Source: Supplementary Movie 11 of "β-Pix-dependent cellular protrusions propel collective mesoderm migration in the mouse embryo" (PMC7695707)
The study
The authors film living mouse embryos in culture at about E7.5, when mesoderm cells lie between the epiblast and the visceral endoderm, and test what β-Pix (Arhgef7), an activator of the small GTPases Rac1 and Cdc42, does in these cells. They compare wild-type embryos with embryos lacking β-Pix in the epiblast and its derivatives.

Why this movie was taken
It is a close view of a single mutant mesoderm cell, paired with a separate wild-type movie. The embryo is described as a β-PixΔEpi mutant with mosaic membrane-GFP expression, so that a single cell outline can be seen. Membrane-GFP marks the membranes of the mesoderm cell; cytoplasmic Hex-GFP marks the neighbouring anterior visceral endoderm cells. Both are green. Single panel, sagittal confocal view, projection about 8 µm thick, one frame every 5 min for 35 min (8 frames; clock in h:min). Scale bar 5 µm.

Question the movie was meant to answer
What do the protrusions of a mesoderm cell without β-Pix look like next to the visceral endoderm, and how do they change over time?

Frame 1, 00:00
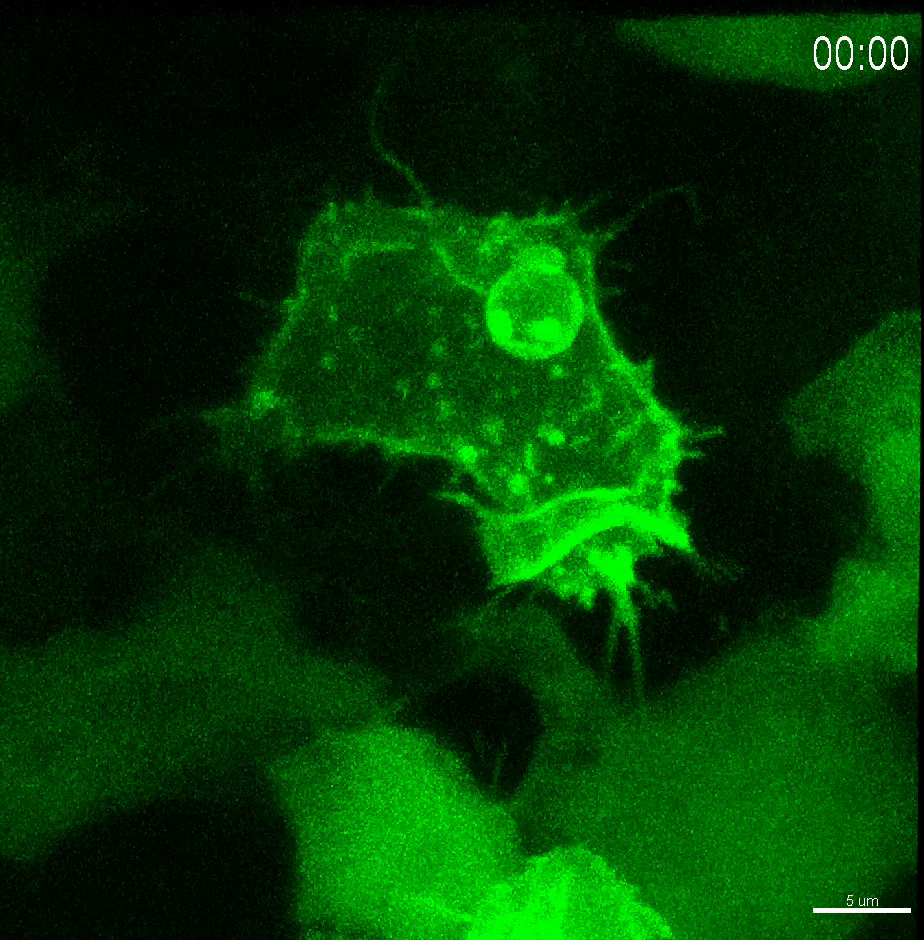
A mesoderm cell lacking β-Pix lies beside the visceral endoderm, and mosaic membrane-GFP traces its surface and internal membranes. Its anterior visceral endoderm neighbours carry cytoplasmic Hex-GFP, so they appear as diffusely filled bodies. Mesoderm cells normally leave the primitive streak and crawl between epiblast and visceral endoderm. In migrating cells generally, Rac1 drives branched actin that pushes out broad lamellipodia, while Cdc42 supports polarity and filopodia; β-Pix helps activate both at adhesions. The movie asks which protrusions remain without it, and whether they are stable and directed.

The cell is spread over roughly 25 µm along its longest axis and can clearly still protrude. Its membrane is densest at the end nearest the larger group of endoderm cells, where curved ridges, probably ruffles or folded sheets, give way to a ragged edge with a few spikes up to about 5 µm long, whose tips overlie or reach the endoderm. Yet short filopodia-like spikes stud much of the remaining outline, and long, thin processes extend from the opposite side, so protrusion is not confined to one front. Small puncta are probably endocytic vesicles. The roughly 5 µm membrane-bound compartment holding bright bodies may be a large endosome, macropinosome or phagosome. One frame cannot show whether the cell is migrating, nor which features result from losing β-Pix.

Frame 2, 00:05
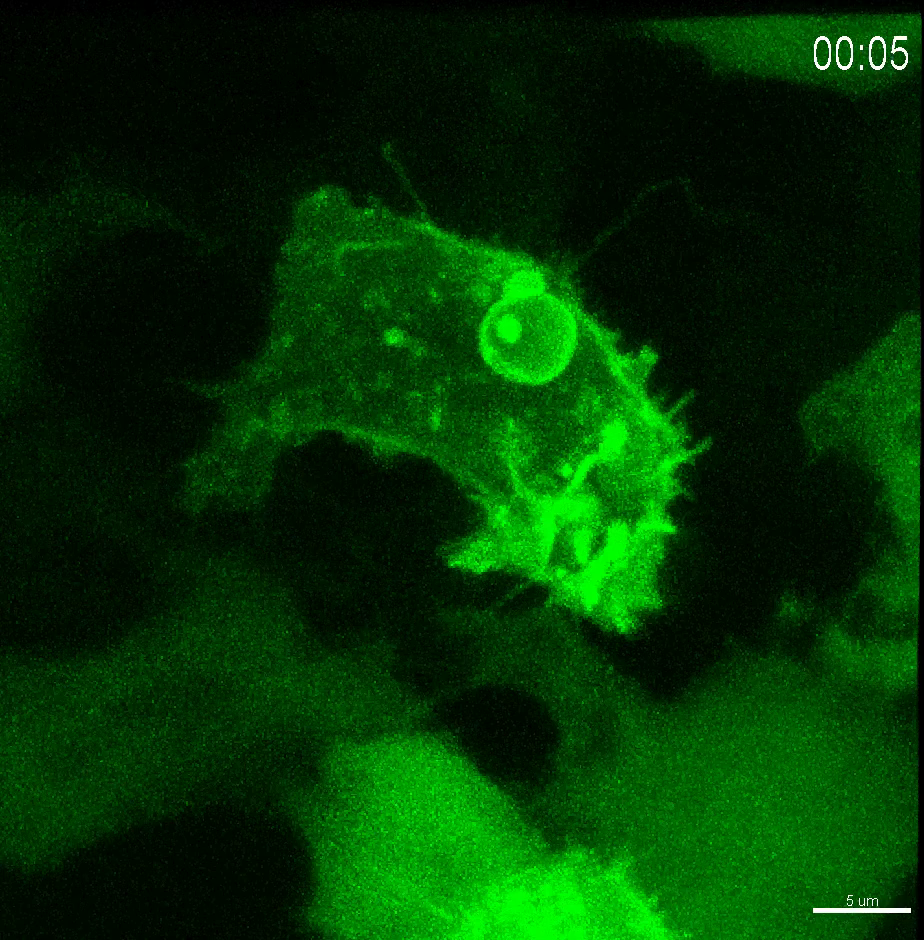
The mutant cell is remodelling its membrane quickly and in several places at once, rather than building on one stable front. At the endoderm-facing end, the smooth curved ridges have broken up into short, irregular folds. The long spikes there are gone, while the blunt edge has advanced by only about 1 µm. This turnover within 5 min fits ruffling, with actin-driven sheets folding back instead of holding on adhesions, though the adhesions are not labelled.

Meanwhile the cell pushes a broad, faint lobe from its other end, and the margin between the two lobes becomes more concave, so it is probably pulled two ways. The opposite shoulder has withdrawn by a few micrometres, yet the bend of the fine process there stays in place while the stretch between bend and margin lengthens from about 5 to 7 µm, which suggests a retraction fibre. The other long process has lost about half its visible length, by retracting or by leaving the imaged slice. The large compartment persists while its contents rearrange, suggesting a fluid lumen. Sheet formation evidently survives without β-Pix; persistence is still untested.

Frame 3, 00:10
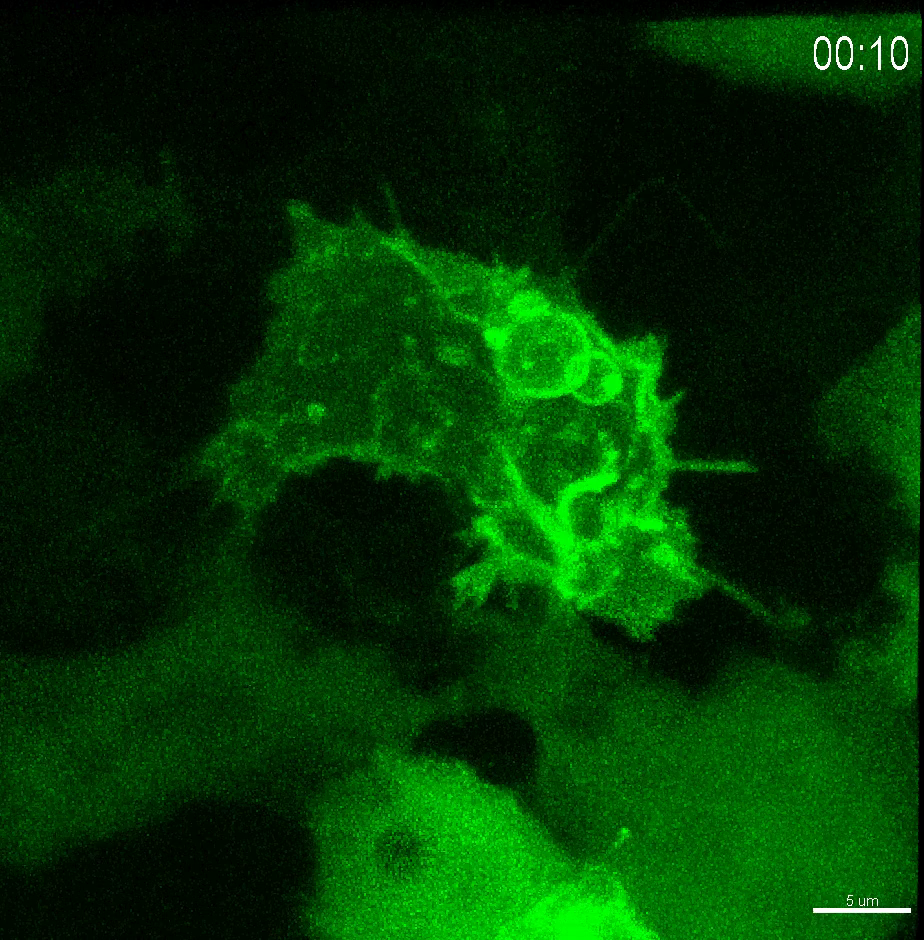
The mutant cell now puts out long, thin spikes while its broad edges barely gain ground. Two nearly straight, filopodia-like processes, each about 4–6 µm long, have appeared on the endoderm-facing side. They point into the gap between the cell and its neighbours, and one ends near a faint patch there, though contact cannot be judged. If they grew in the imaged slice, extension at roughly 1 µm/min or more fits bundled actin, so filopodium-like growth does not strictly need β-Pix here; other Cdc42 activators or formins could drive it.

Behind them, the folds have merged into a sinuous ridge and the edge has frayed into forked fingers, while the opposite lobe has slipped back by about 1 µm. Its advance was therefore brief. The bent fine process on the withdrawing shoulder holds its bend within about 1.5 µm and can now be followed well past it, for about 11 µm in all, so it remains anchored or held there. The straight process farther along that margin has shortened again, to less than 3 µm, so its tip is probably retracting. A smaller vesicle holding a bright body now abuts the large compartment, perhaps by budding, docking or entering the slice.

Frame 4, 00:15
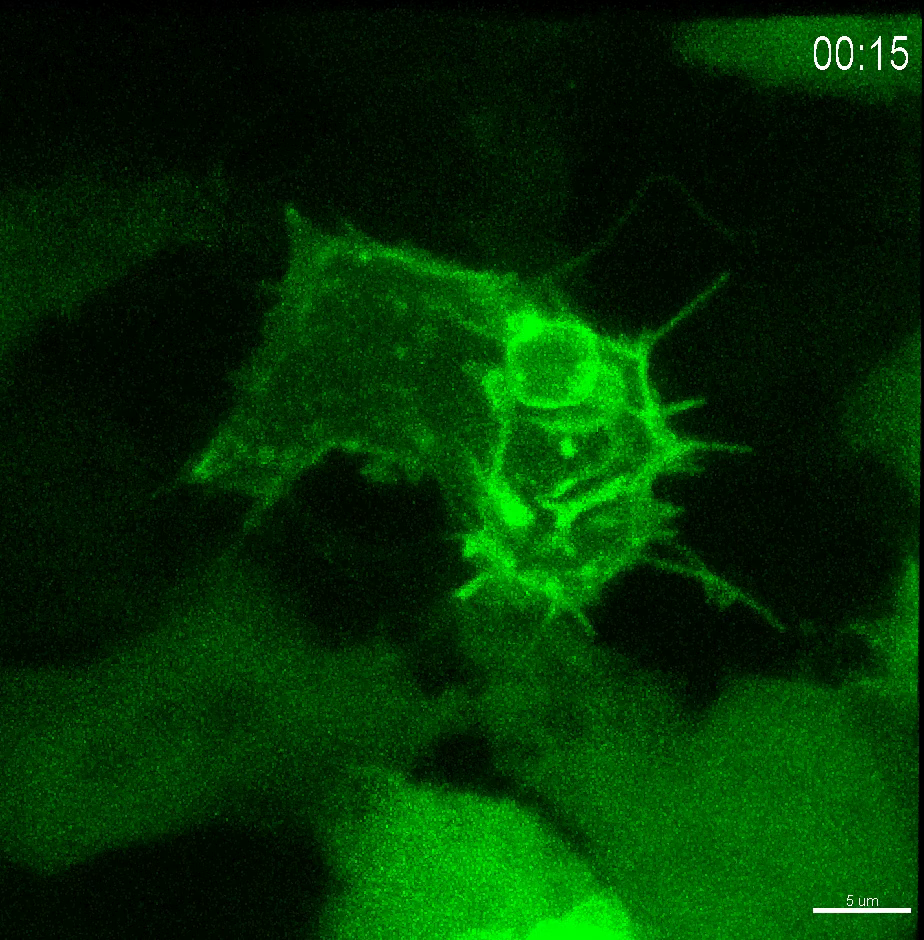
The mutant cell withdraws its broad endoderm-facing sheet, leaving that end bordered by spikes. The sheet's outer corner has pulled back by about 2–4 µm, while the lower spike keeps its tip in roughly the same place and lengthens at its base to about 8 µm. Its outer 5 µm already projected beyond the sheet, so that part was probably pushed out as a filopodium, whereas the newly exposed inner part is probably a retraction fibre. The forked base and small web along it fit membrane left behind.

A new, straight process of about 6 µm at the upper corner of this end does look like filopodial extension. The middle spike persists, slightly shorter, beside new short ones, so some spikes outlast the sheet over this interval.

The opposite lobe now has smoother, concave edges strung between pointed corners, suggesting contractile tension between attachments. Inside, the sinuous ridge has become straighter folds. The vesicle beside the large compartment is no longer distinct, so it may have fused or left the slice.

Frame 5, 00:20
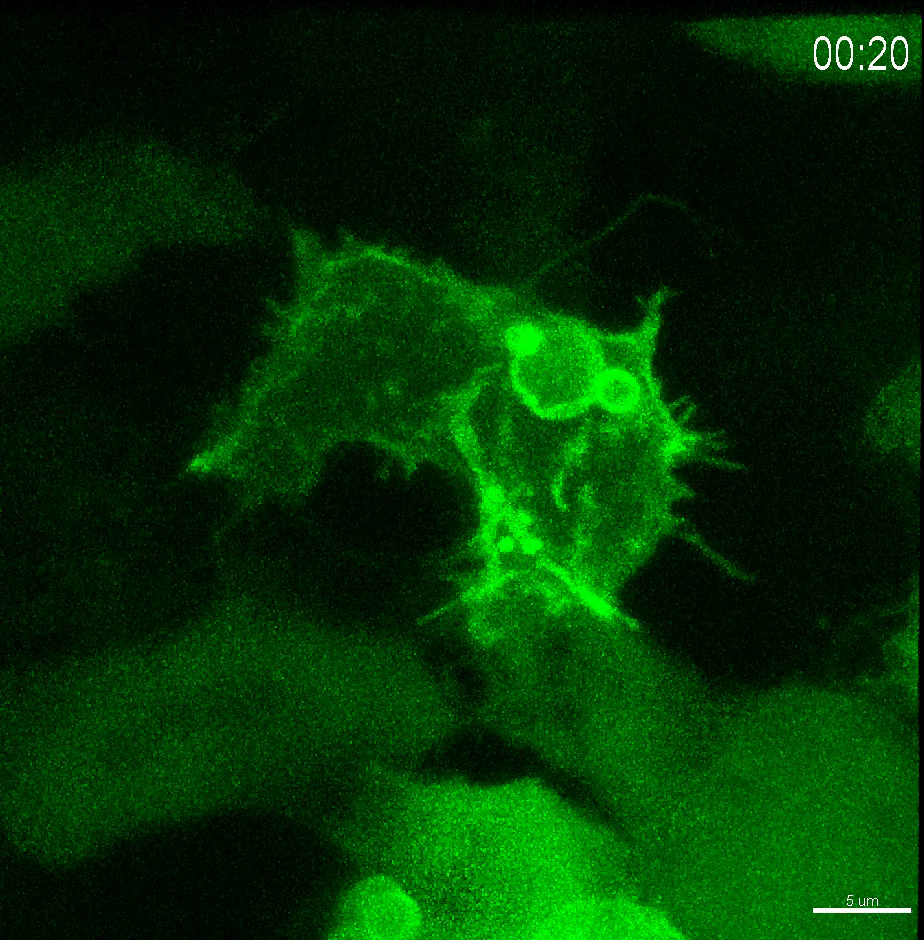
The mutant cell shifts its protrusive activity again, this time to the edge bordering the nearest endoderm. There it spreads a small, faint lobe of about 2–3 µm, probably a thin sheet sliding along or over its neighbour, flanked by two straight, rod-like processes. One has lengthened by roughly 2 µm from a stub; the other is thick at its base and could be a bundle or a fold seen edge-on.

Meanwhile two earlier spikes fail: the upper process has shrunk from about 6 to 3 µm into a forked, tapered stump, and the lower one has lost nearly half its length as its tip withdrew by about 3 µm. Only the spikes between them still stand, so most spikes, like the sheet, turn over within minutes. The folds that crossed this end have largely flattened, while a long ridge remains along the neck beside the bay between the two lobes.

The opposite lobe keeps its lower corner, consistent with attachment there, so the cell remains stretched. A ring-like vesicle about 2 µm wide now abuts the large compartment; whether it is the earlier one returning is unclear.

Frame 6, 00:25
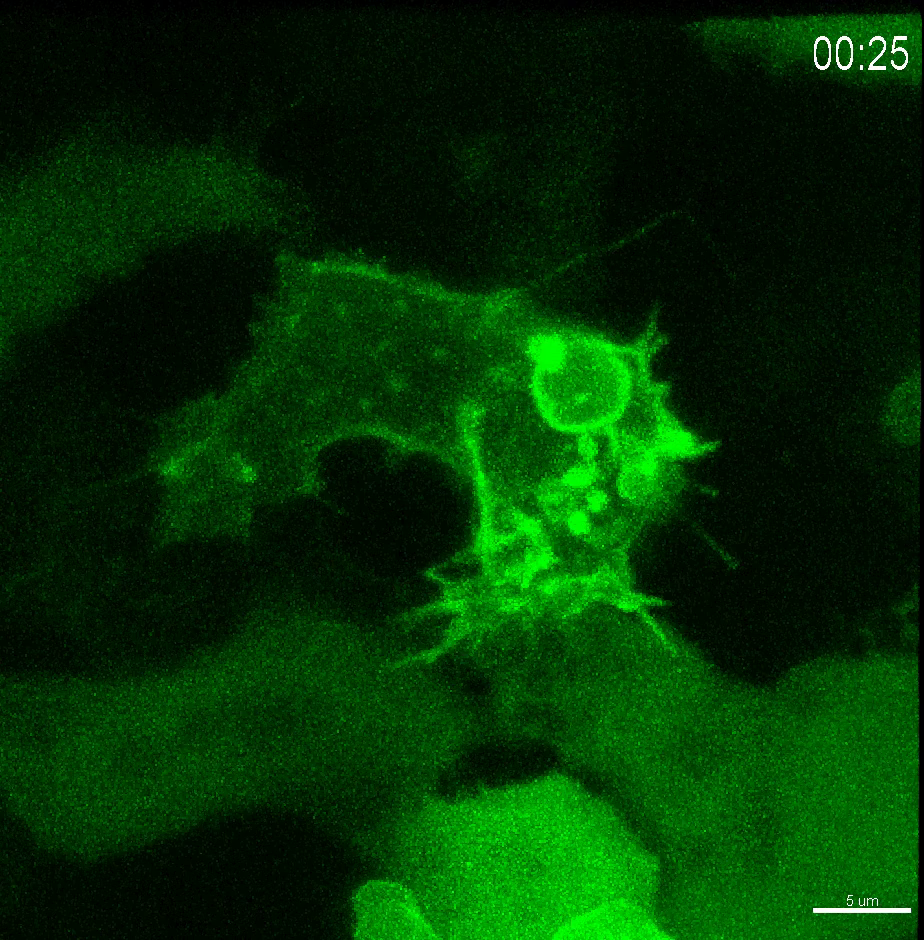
The mutant cell turns its endoderm-bordering edge into a fan of folds and spikes, so the thin lobe of 5 min ago did not last as a smooth sheet. Crumpled membrane crests now line this edge, probably from sheets folding back, and straight processes splay from both corners. Their tips reach about 2 µm beyond the earlier ones, overlying or touching the Hex-GFP neighbours.

At the far lobe, the cell spreads a new faint flap past the corner I took as an attachment, so that corner was not a fixed limit. The bay between the two lobes is now smoother and more rounded, as expected under tension. On the third side, the margin withdraws by 1–2 µm, leaving the outer part of the old spike near its former tip position, which favours a retraction fibre.

The large compartment keeps its size, but its ring-like neighbour is gone. Bright bodies now string out beneath it, possibly relocated endosomes or fragments, though vesicles entering the slice would look similar.

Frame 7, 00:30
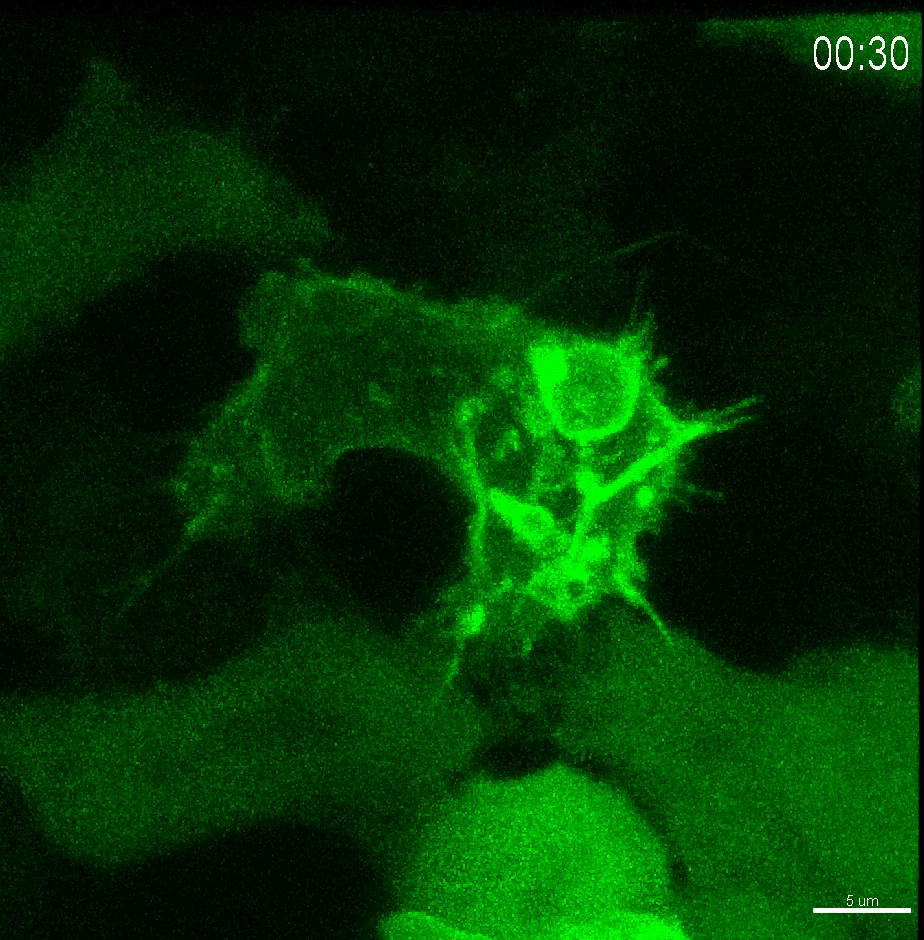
The mutant cell collapses the fan of folds on its endoderm-bordering edge within 5 min and protrudes elsewhere, so this front did not hold either. One splayed process keeps its tip position over the endoderm, while those at the other corner have given way to a single steeper, beaded process, either newly grown or swung into place.

On the side facing away from the far lobe, a forked spike reaches about 2 µm further out. It is continuous with a straight ridge about 6 µm long across the cell body, probably a membrane fold, perhaps over bundled actin. Similar ridges replace the string of bright bodies, so some of those may have been pieces of folded membrane rather than endosomes.

The far lobe loses its new flap but bears a thin, forked process about 6 µm long. Its tips lie beyond the flap's former edge, which favours filopodial growth over a pure retraction fibre. A small lobe also bulges at the upper shoulder, beside an endoderm cell that has been edging or drifting toward it. The large compartment persists and shifts by only about 0.5 µm in these 5 min, so this burst of remodelling does not visibly carry the cell body along.

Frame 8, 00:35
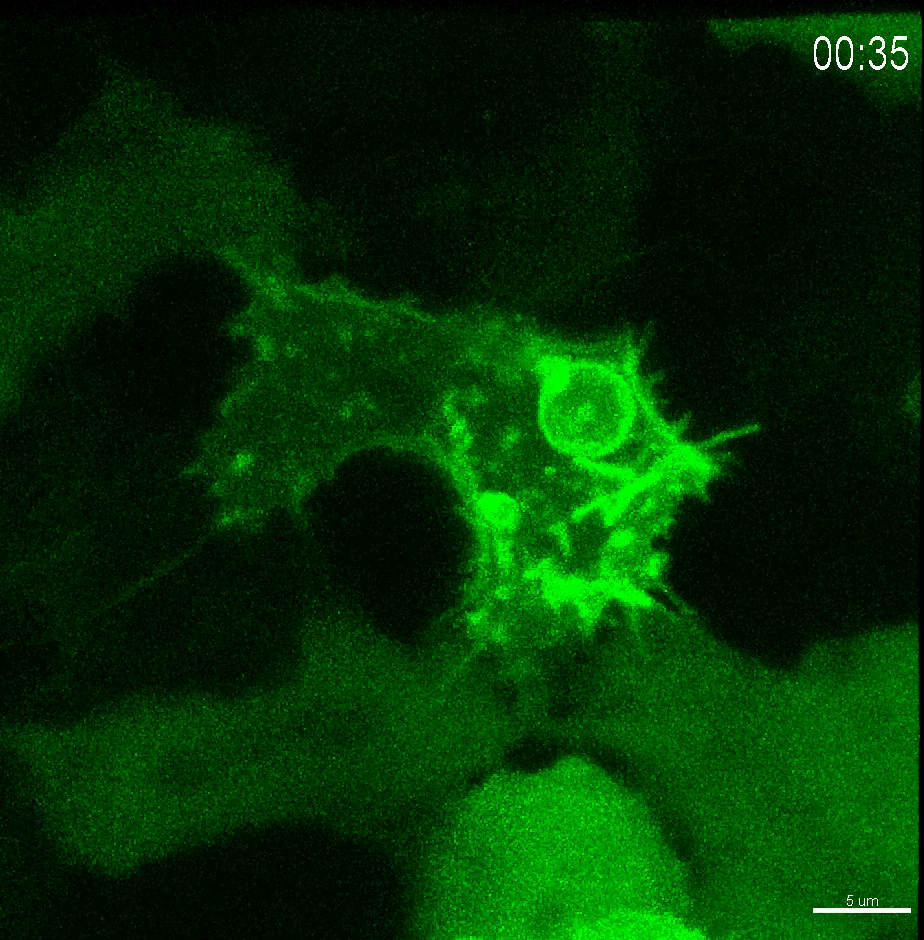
The mutant cell ends the movie still exchanging one set of protrusions for another. At the far lobe, the corner withdraws by 1–2 µm while its thin process reaches farther out, now about 7–8 µm long. It therefore probably combines tip growth with membrane left behind. The upper shoulder's small rounded lobe gives way to a tapered extension alongside the endoderm cell that now overlaps it.

On the side away from that lobe, the forked spike becomes a single straight one beside a dense, toothed wedge. The long ridge persists but now looks like two parallel rods, consistent with membrane folds that can outlast a frame. The endoderm-bordering edge contracts into a dense, short-toothed band and its splayed processes fade.

Since the start the large compartment has shifted about 6 µm, but the endoderm beside it has moved several micrometres in much the same direction, so the cell has gained little ground on its neighbours. Without β-Pix, this cell still makes sheets and spikes, but over 35 min no broad front matures into sustained advance. Poor Rac1/Cdc42 coordination could contribute, but wild-type mesoderm cells also send projections in several directions before the body moves (PMC6450669), so this shifting alone is not evidence of it.

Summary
A mesoderm cell crawls by coupling actin-driven sheets and filopodia to adhesion. β-Pix normally helps activate Rac1 and Cdc42 there, and this cell lacks it. It protruded throughout, but sites kept changing. At 00:00 membrane-GFP showed curved folds and spikes at its endoderm-facing end. By 00:05 the folds had broken up, and a broad lobe spread at the other end. Straight spikes appeared at 00:10. The endoderm-facing sheet then withdrew by 00:15, exposing the base of one spike as a probable retraction fibre. A thin lobe beside the endoderm at 00:20 became a fan of folds and spikes by 00:25, which collapsed by 00:30. At 00:35 the far lobe bore a thin process, while a spike and toothed wedge occupied another side.

The large compartment shifted about 6 µm, mostly toward the endoderm, but the adjoining endoderm moved several micrometres in much the same direction. Most of that displacement is therefore probably tissue movement or drift shared by both. The cell reshaped without clearly shrinking, and no broad front advanced steadily.

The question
Without β-Pix, this cell makes thin, straight or forked spikes, mostly 3–8 µm long, with small broad-based sheets and crumpled folds on several sides, including over or beside the visceral endoderm. Most broad protrusions change or collapse within 5–10 min, although some thin processes last longer. The sheet loss at 00:15, the lobe-to-fan change from 00:20 to 00:25 and its collapse by 00:30 show this best; 00:10 and 00:35 show the spikes. The persisting sheets suggest some Rac activity remains, because fibroblasts without Rac lose lamellipodia yet keep filopodia (PMC3817791).

The paired wild-type movie helps to separate the two. That cell also switches protrusion sites between frames and carries folds, so changeability is not specific to the mutant. It differs in reach: some of its thin processes extend 15–20 µm, against about 12 µm for the longest, bent process measured from 00:20 here. Wild-type mesoderm elsewhere also sends projections in several directions before its body moves (PMC6450669).

The movie answers clearly what these protrusions look like and that they are changeable, but only partly how they change, because 5-min sampling misses faster events and thin processes can leave the slice. One cell of each genotype, in different surroundings, cannot show that β-Pix loss causes the difference.

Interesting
The roughly 5 µm compartment lasts all 35 min, with changing contents and neighbouring vesicles. It could be a phagosome holding cell debris, or a macropinosome; I am fairly sure it persists, but unsure of its identity. Rab5, LAMP1 and pH reporters, fluid dextran and a cell-death marker would distinguish these, with wild-type cells showing whether it is mutant-specific.

One bent process, about 12 µm long at 00:20, keeps its bend within about 2 µm from 00:00 to 00:25 while its base shifts along the withdrawing margin. It may be a tether held by matrix or an unlabelled cell; confidence is moderate. Faster volumetric imaging with labelled actin, matrix and neighbours, then laser cutting, would test this.

The bay between the lobes becomes smooth and round by 00:35 around a dark space 8–9 µm wide. That space is already present by 00:10, bordered by endoderm on its other side, and similar dark spaces flank the cell. The cell may therefore be fitting itself around an unlabelled neighbour, rather than bridging fluid under tension; confidence is low. A ubiquitous second membrane label would decide.

